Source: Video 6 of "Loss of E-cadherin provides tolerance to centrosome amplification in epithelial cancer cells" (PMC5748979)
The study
The authors give human cell lines extra centrosomes and ask what determines how these are arranged during mitosis, testing E-cadherin (gene CDH1), contractility of the cell cortex and HSET/KIFC1, a minus end-directed microtubule motor.

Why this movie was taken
It belongs to the centrosome-tracking experiments. The cell is a binucleated MCF10A (human mammary epithelium) CDH1-/- cell, E-cadherin knocked out by CRISPR-Cas9, treated with HSET siRNA. Dihydrocytochalasin B (4 µM, 20 h, then washed out for 24 h) blocked cytokinesis beforehand, so the cell enters mitosis with four centrosomes. Centrin1-GFP (white on grey) marks centrioles, hence centrosomes. Green lines appear to be tracked centrosome paths; how much time each covers is not stated for this movie. Single panel; spinning-disk confocal, 100x, 35 z-slices 0.5 µm apart (presumably shown projected), every 40 s. Printed clock 00:00:00 to 01:06:00 (h:min:s). Scale bar 3 µm. No DNA, microtubule or membrane marker is described.

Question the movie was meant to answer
How do the individual centrosomes move, and how do the distances between them change over time, in a CDH1-/- cell treated with HSET siRNA?

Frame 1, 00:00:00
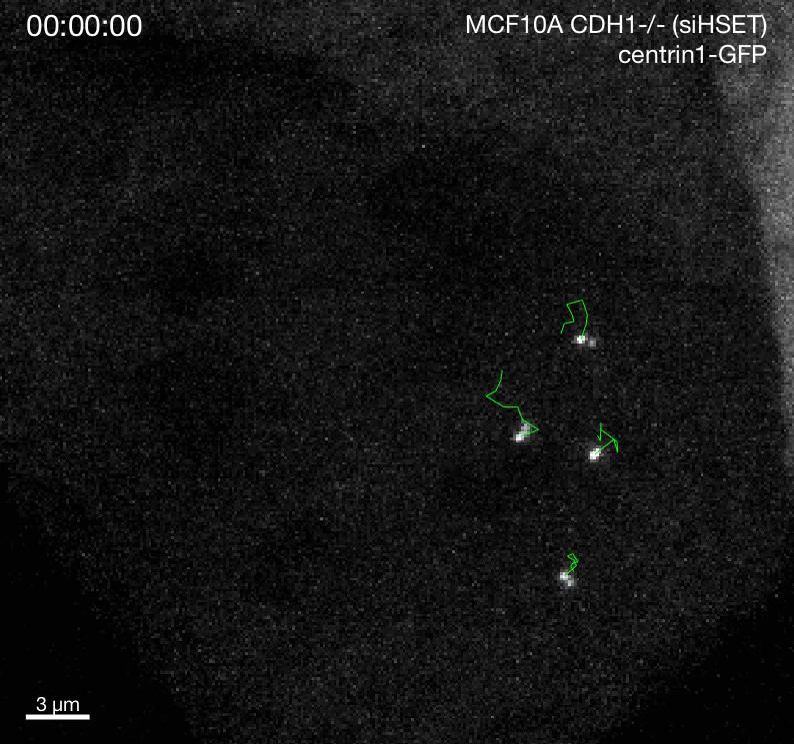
The cell carries four centrosomes, the microtubule-organizing centres that normally number two at mitotic entry and form the two spindle poles. Blocked cytokinesis left this cell binucleate with two centrosomes, and their duplication made four. Centrin1-GFP shows them as four separate foci, at least three resolving into close pairs, as expected of centrosomes that each contain two centrioles.

Extra centrosomes can be gathered into two poles. HSET, which crosslinks and slides microtubules toward their minus ends, is known to help draw poles together, while cortical contractility and cortical pulling on astral microtubules can also reposition them. This cell lacks E-cadherin and has been treated to deplete HSET, so the test is whether its centrosomes can still approach and stay together.

At present they are unclustered but confined to one region of the cell: the closest pair lies roughly 3.5 µm apart and the outermost pair about 11 µm in projection. The broad, dim cytoplasm suggests a still-spread cell, probably in late G2 or at mitotic entry, although without a DNA marker I cannot stage it. The short, bent tracks suggest wandering rather than directed travel, but since they already appear at time zero, they may show upcoming or earlier positions.

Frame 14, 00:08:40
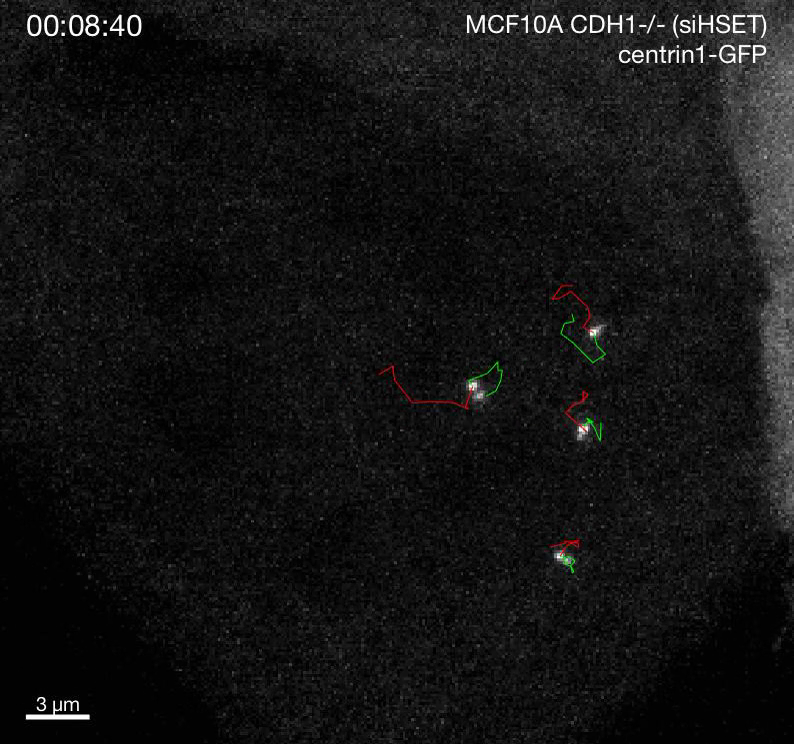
The four centrosomes remain separate even though two of them briefly come within likely clustering range. The closest pair opens first: one partner moves about 3 µm net toward the cell interior, mostly in the first six minutes, and its gap widens from about 3.5 to 5.5 µm. The centrosome it leaves behind then acquires a new nearest neighbour. The one farthest from the cell-free edge loops out and back, and at 06:40 passes only about 2.7 µm from it, the tightest approach so far. The two do not pair: by 08:40 they are about 4.8 µm apart again. Apart from the one moving inward, each centrosome shifts only about 1 µm net.

Such uneven motion probably reflects microtubule forces acting differently on each centrosome, for instance dynein at the cortex or nuclear envelope, or Eg5 pushing neighbours apart. In other cells, extra centrosomes that end up clustered are reported to lie about 5.6 µm apart at nuclear envelope breakdown and 3.1 µm at anaphase, distances over which HSET acts (PMC7271317). An approach to 2.7 µm that does not hold therefore fits weak HSET crosslinking, but it may also come too early in mitosis to count. Clear rounding is not seen.

The initial tracks showed upcoming positions: the centrosomes then followed them.

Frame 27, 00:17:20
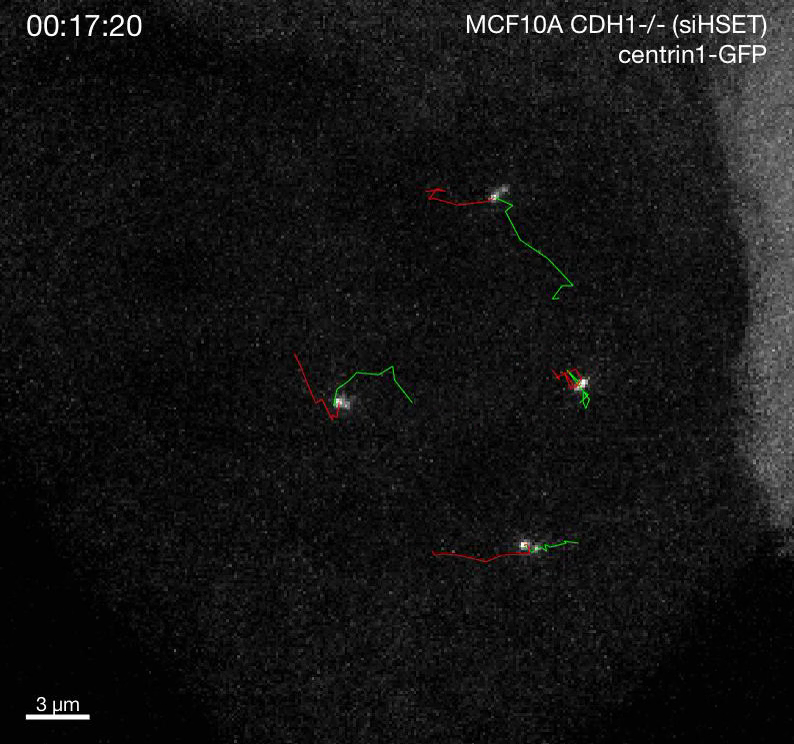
The centrosomes are dispersing rather than clustering: all six distances between them grow, and the closest two are now about 8 µm apart, up from 4.8 µm. Two do most of the moving. The centrosome that left the original pair travels another 6 µm or so away from its former partner, mainly between 10 and 16 min, then pauses. The one farthest from the cell-free edge moves about 8 µm, with its fastest run, a little over 2 µm/min, between 14 and 16 min. The other two shift about 2 µm net, one jittering and the other reversing to drift inward, so the whole cell is not simply drifting or rotating.

The four now ring a central area, probably nuclear or chromosomal. This looks like the separation typical of early mitosis, when Eg5 pushes antiparallel microtubules apart and dynein pulls from the nuclear envelope or cortex. With HSET depleted, inward force opposing this may be weak, but normal separation could look the same.

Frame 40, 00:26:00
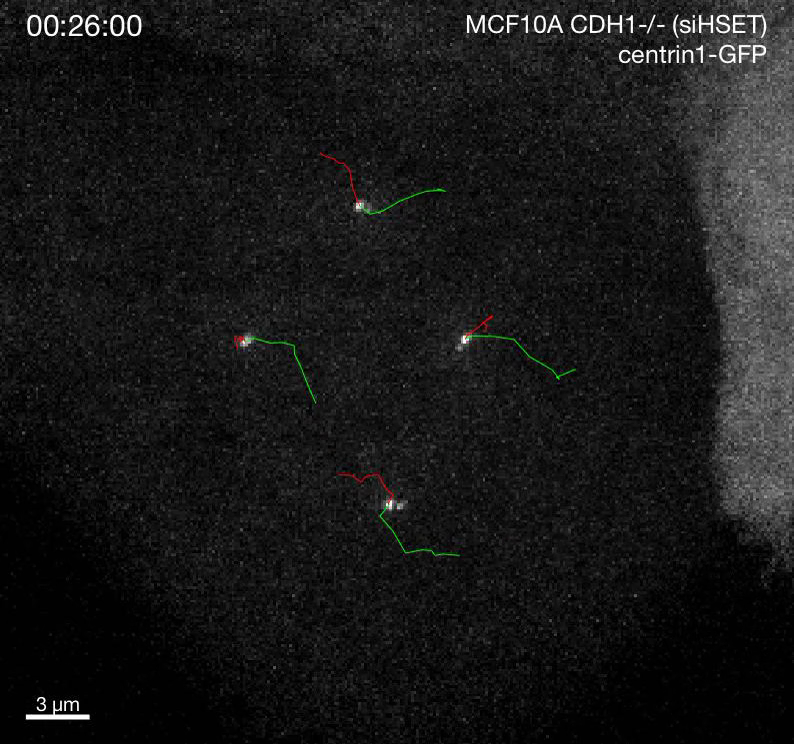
The centrosomes stop dispersing and travel together across the cell as it starts to round up, probably marking mitotic entry. All four move 5 to 7 µm in much the same direction, away from the brighter neighbouring cell. The array first widens, its widest gap reaching about 17.5 µm near 22 min, and tightens only after about 24 min, to 14 µm. The two earlier fast movers close from about 12 to 8 µm, yet the closest pair is still about 8 µm apart.

They do not start in unison. The one farthest from the cell-free edge runs first, nearly 3 µm between 18 and 20 min, then briefly reverses. The one nearest the free edge follows at about 1.5 µm/min from 18:40 to 21:20. The one nearest the bright neighbour jitters until after 20 min, then makes most of its run after 22:40. That neighbour's border shifts only about 1.5 µm the same way, so drift explains just part of this.

Meanwhile the cell-free edge retracts into view by more than 2 µm and the cytoplasm brightens, as expected of a cell becoming rounder and thicker, although neighbouring cytoplasm also brightens somewhat. Dim patches a few micrometres wide, possibly nucleoli or another compartment excluding the fusion, largely fade between about 18 and 24 min, perhaps with nuclear breakdown.

Astral pulling on the nucleus or forming spindle probably moves the array, and the contracting cortex may press it inward. Approach without pairing fits weak HSET crosslinking, but may simply be too early for clustering.

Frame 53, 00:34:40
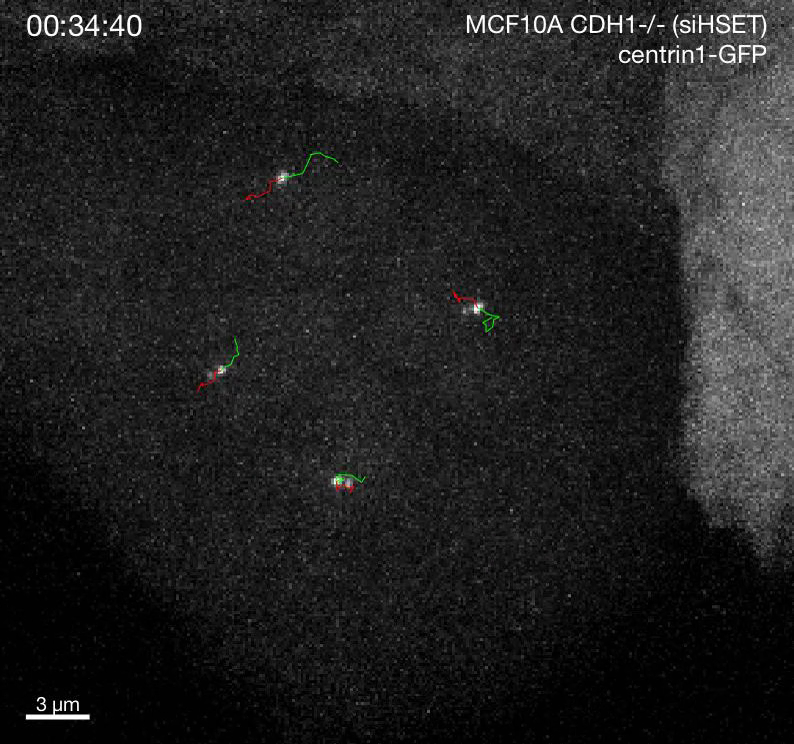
The array's coordinated travel breaks up: the centrosomes loosen again rather than converge, and five of the six gaps grow. The exception is the pair nearest the cell-free edge, which closes from about 10 to 7.5 µm by 32 min, then holds there. One partner does most of this early, then stalls; the other stays almost still until about 29 min, then moves roughly 2 µm. The centrosome nearest the bright neighbour reverses, jumping about 1.5 µm outward, lingering, then turning back. The centrosome farthest from the free edge travels about 4 µm net, first outward and then sideways.

The cell itself keeps rounding: its free edge draws in by roughly another 2 µm, the outline becomes smoothly convex and the cytoplasm brightens further. The centrosomes therefore spread while the cell around them narrows, so cortical contraction is not simply squeezing them together. This probably reflects shifting local pulls on astral microtubules at the cortex, perhaps opposed by Eg5 pushing. Partial approach that stops well short of pairing is compatible with little HSET crosslinking, but chromosomes or an intact nucleus between the centrosomes could also hold them apart.

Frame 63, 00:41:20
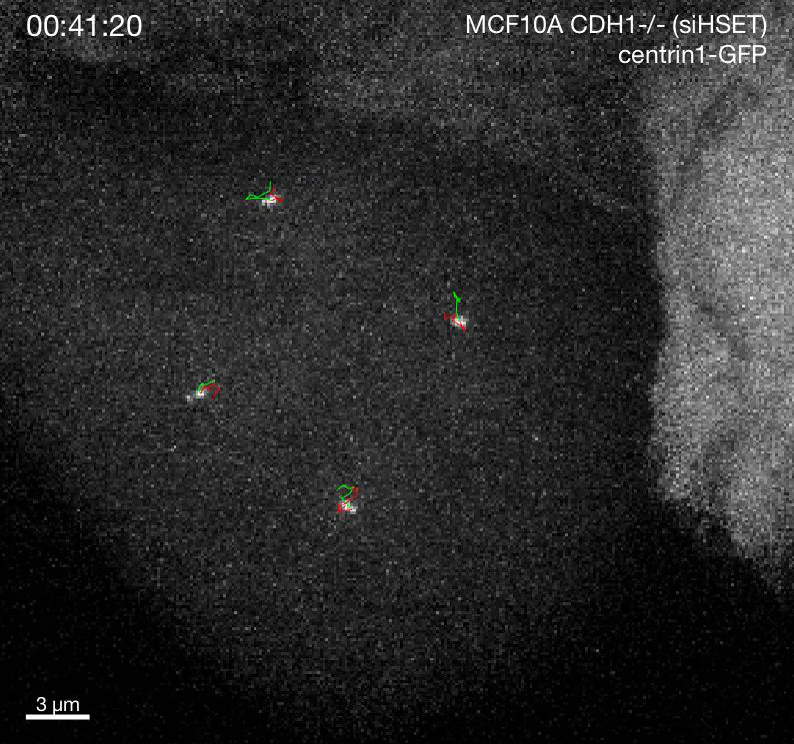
The centrosomes settle into a slower, nearly constant four-cornered arrangement, suggesting that outward and inward forces are now close to balanced. Each shifts only 1 to 1.5 µm net, and five of the six gaps change by about 0.5 µm or less. The exception is the closest pair, next to the cell-free edge: it widens from about 7.6 to 9 µm, mostly before 39 min, so its earlier approach does not mature into pairing.

The remaining motion is mostly local and reversible. The centrosome farthest from the free edge moves about 2 µm sideways, then backtracks from about 39 min; the one nearest the bright neighbour pauses, then turns toward the free edge. All four end about 1 µm nearer that edge. The edge itself draws in by 1 to 2 µm as rounding continues, so the shift is not simple drift of the whole cell.

Poles held apart by spindle microtubules and chromosomes, with astral pulling outside, could produce this stability. Lack of HSET crosslinking may let the pair slip apart, but 8 µm may already exceed the reach of its inward pull: in other cells, centrosomes that cluster are about 5.6 µm apart at nuclear envelope breakdown (PMC7271317).

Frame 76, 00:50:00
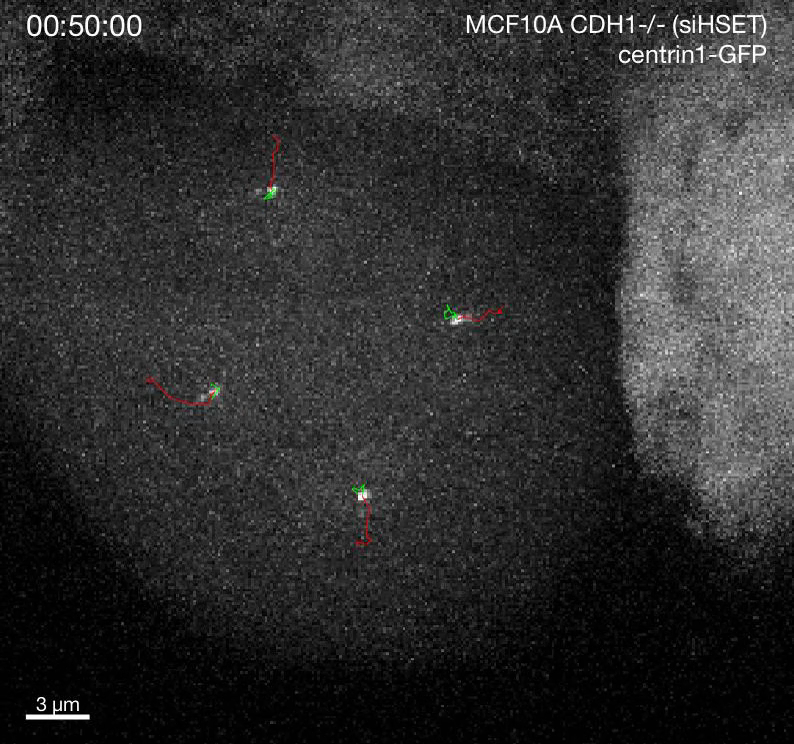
The four centrosomes hold their dispersed, four-cornered arrangement in a steady state, each shifting 1 µm or less net. Most gaps change by well under 1 µm, and the closest pair dips to about 8 µm near 46 min but is back near 9 µm by the end, without pairing. The centrosome at the cell-free end creeps about 1 µm inward by about 47 min, then turns back slightly; the others mainly jitter. The bright neighbour's border advances about 2 µm toward the cell without pushing the array along.

The cell is now nearly round and its free edge retracts only about 1 µm more, so most of the rounding is done. A stable array inside a rounded cell suggests balanced forces in a multipolar, metaphase-like spindle, each pole held by chromosomes and spindle microtubules, though neither is labelled. In a companion cell of the same study with a second marker that looks like chromatin, four separate centrosomes hold a similarly steady array around a cross-shaped chromosome plate. Weak HSET crosslinking would help leave four poles apart, but one cell cannot show that.

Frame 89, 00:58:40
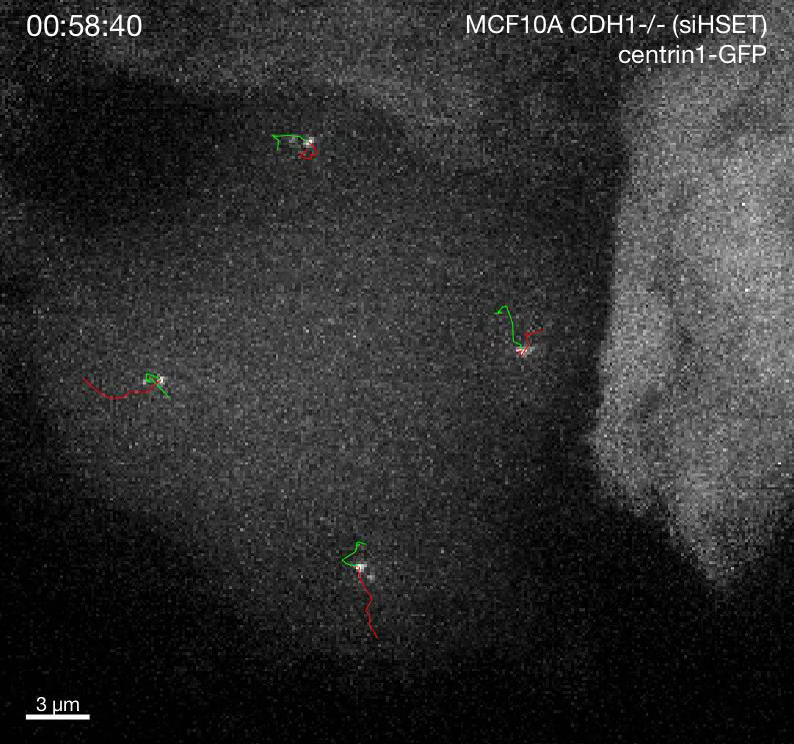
The balance breaks abruptly at about 50 min: all four centrosomes move outward in four different directions, and all six gaps grow by roughly 3 to 5 µm. The closest two are now nearly 13 µm apart and the widest pair about 20 µm, so nothing has clustered.

Almost all of this widening is complete by about 54:40. The centrosome at the cell-free end leads, moving about 1.6 µm in the first 80 s, while the one opposite the bright neighbour starts late, then runs at over 1 µm/min. Afterwards the gaps nearly plateau; from 56 min two centrosomes slide sideways instead.

A near-synchronous burst after a long steady state strengthens the multipolar metaphase reading and probably marks anaphase: cohesion loss, antiparallel microtubule sliding and dynein pulling on astral microtubules would all drive poles apart. The cell outline also draws in between some poles, perhaps early furrowing. Without a DNA marker, stronger cortical pulling alone remains possible.

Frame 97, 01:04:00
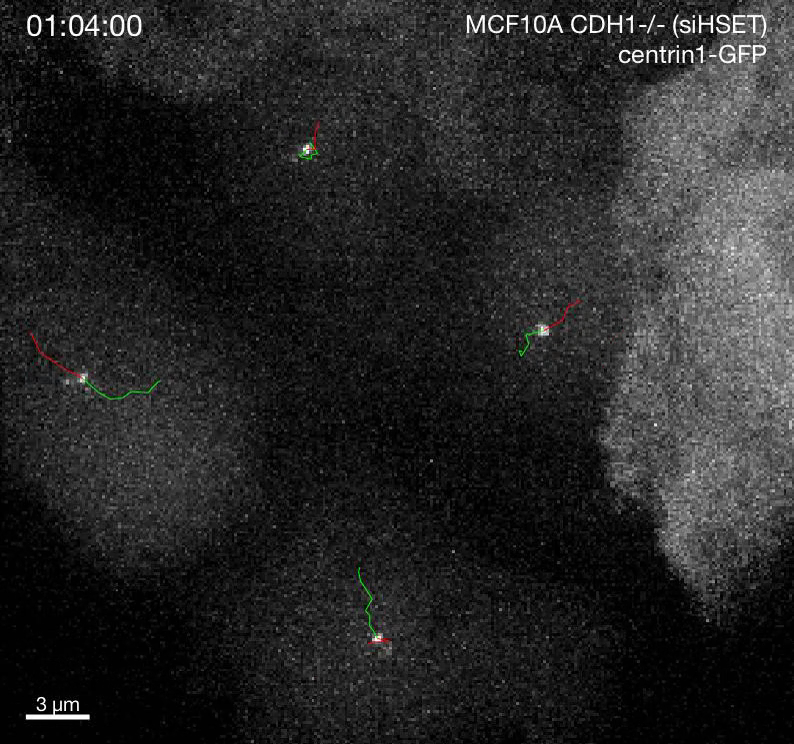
The cell divides in four directions at once: its dim cytoplasm, still continuous at 59:20, pinches into four rounded lobes, each holding one centrosome. The lobe farthest from the bright neighbour becomes distinct first, by about 01:01, then the one at the cell-free end. The two smaller, fainter lobes, one beside the bright neighbour and one farthest from the free edge, stand out by 01:02 to 01:03. By 01:04 the former centre has lost most of its signal. The cleft between those two fainter lobes is the shallowest, so cytoplasm may still join them, and thin bridges could remain elsewhere.

Two centrosomes move out with their lobes. The one at the cell-free end starts after 59:20 at about 1 µm/min, and the one opposite the bright neighbour moves about 3 µm after 01:00:40. The other two barely travel: the one beside the neighbour shifts about 1 µm and the one farthest from the free edge even eases slightly inward. Five of six gaps widen by about 2 to 5.5 µm, while the gap between those two stays near 14 µm, now the closest.

This supports anaphase followed by multipolar cytokinesis and makes cortical pulling alone a less likely explanation for the earlier burst. Actomyosin furrows and lobe spreading now probably carry the poles apart. Missing HSET crosslinking may have left them unclustered until division, but this cell alone cannot prove it.

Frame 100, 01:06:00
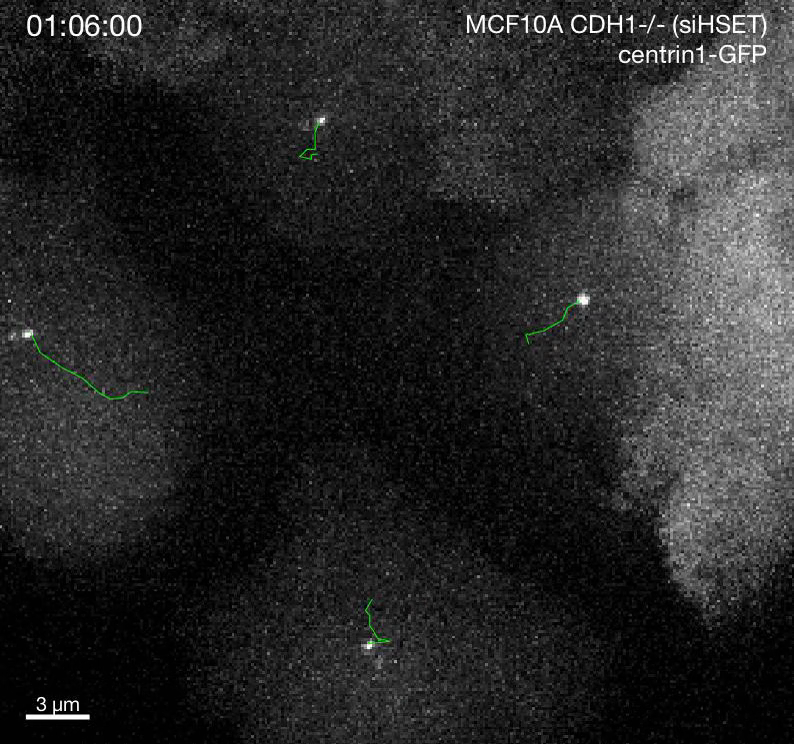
The four lobes continue to separate, and most of the centrosomes are carried outward with these prospective daughters. All six gaps grow by roughly 1 to 4.5 µm, but unevenly. The centrosome opposite the bright neighbour runs steadily at about 1.7 µm/min while the inner edge of its lobe recedes about 3 µm. The one beside the neighbour moves about 2.4 µm outward. The one farthest from the cell-free edge stays nearly put until 01:04:40, then moves about 1.5 µm, whereas the one at the cell-free end only jitters.

The matched retreat of lobe and centrosome suggests daughter spreading or migration after furrowing, perhaps with dynein repositioning centrosomes inside the lobes. The centre darkens further and the lobes stay distinct, but thin bridges could persist, so completed abscission is unproven.

The closest pair ends about 15 µm apart and the widest about 26 µm, from 3.5 and 11 µm at the start. The four centrosomes never clustered, despite a brief approach to 2.7 µm early on, and each has its own lobe. This is consistent with inadequate HSET-driven gathering, though establishing that requires comparison with many HSET-containing CDH1-/- cells.

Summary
Blocked cytokinesis and centrosome duplication give this cell four centrosomes, each potentially a spindle pole. They must either be gathered into two poles or pull the cell into more. HSET crosslinking and cortical contraction normally favour gathering, while Eg5 sliding and astral pulling can separate poles. At 00:00 the four sit close together, with the nearest pair about 3.5 µm apart; at 06:40 another pair passes within 2.7 µm but does not stay. By 17:20 they have dispersed, in bursts of a little over 2 µm/min. Until 26:00 they travel across the cell together and tighten slightly, without pairing. From about 20 min the cell rounds: its free edge draws in and its cytoplasm brightens, probably marking mitotic entry. After some loosening, the centrosomes hold a nearly constant four-cornered array from about 35 to 50 min, probably a multipolar metaphase-like spindle. At about 50 min all four move outward almost together, widening every gap by 3 to 5 µm, mostly by about 54:40, as expected of anaphase. After 59:20 the cytoplasm pinches into four lobes, each with one centrosome, which separate until 01:06:00, consistent with multipolar cytokinesis.

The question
The movie answers the descriptive question clearly for this cell, in projection. Individual centrosomes move in uneven, often reversible bursts, then become almost stationary, then separate radially. The closest gap goes from 3.5 µm (00:00) to 2.7 µm (06:40), 8 µm (17:20), about 9 µm (41:20), 13 µm (58:40) and 15 µm (01:06:00); the widest goes from 11 µm (00:00) to 17, 15, 20 and 26 µm at the last four of these times. Temporary approaches, to 2.7 µm at 06:40 and from 10 to 7.5 µm by 32 min, never become pairing. The study's companion movies offer single-cell comparisons: a CDH1-/- cell without HSET siRNA brings two of its four centrosomes to about 1 µm and keeps them there to the end of its movie, whereas a wild-type cell with HSET siRNA also stays unclustered and forms four lobes. This fits loss of HSET-driven gathering, not compensated by loss of E-cadherin, but the mechanism still needs many cells, knockdown measurements and a marker of mitotic stage.

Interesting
1. The centrosomes travel 5 to 7 µm in a similar direction around 18 to 26 min, starting at different times, as the cell begins to round. The nucleus or forming spindle may be repositioned by asymmetric cortical dynein pulling. The shared motion is clear, although cell drift explains some of it; the cause is uncertain. Image DNA, microtubules and membrane, and deplete LGN or NuMA.

2. The two centrin foci within three of the centrosomes look more widely spaced late (about 0.7 to 0.9 µm at 01:06:00, against roughly 0.4 to 0.6 µm at the start); the fourth is not resolved. This could be centriole disengagement, which separase and Plk1 promote at mitotic exit (PMC4682042). Confidence is low: spacing fluctuates throughout, one pair is already near 0.7 µm before the anaphase-like burst, and tilt and resolution matter. Measure spacing in 3D, and inhibit separase or Plk1.

3. The centrosomes separate almost synchronously after a long steady state, and four lobes follow. The cell may satisfy its checkpoint despite four poles and divide its chromosomes unequally. Confidence is moderate for anaphase and for four lobes, and low for the final number of daughters, since bridges may remain or lobes may fuse again. Follow H2B and a membrane marker, with and without an Mps1 inhibitor, through abscission.

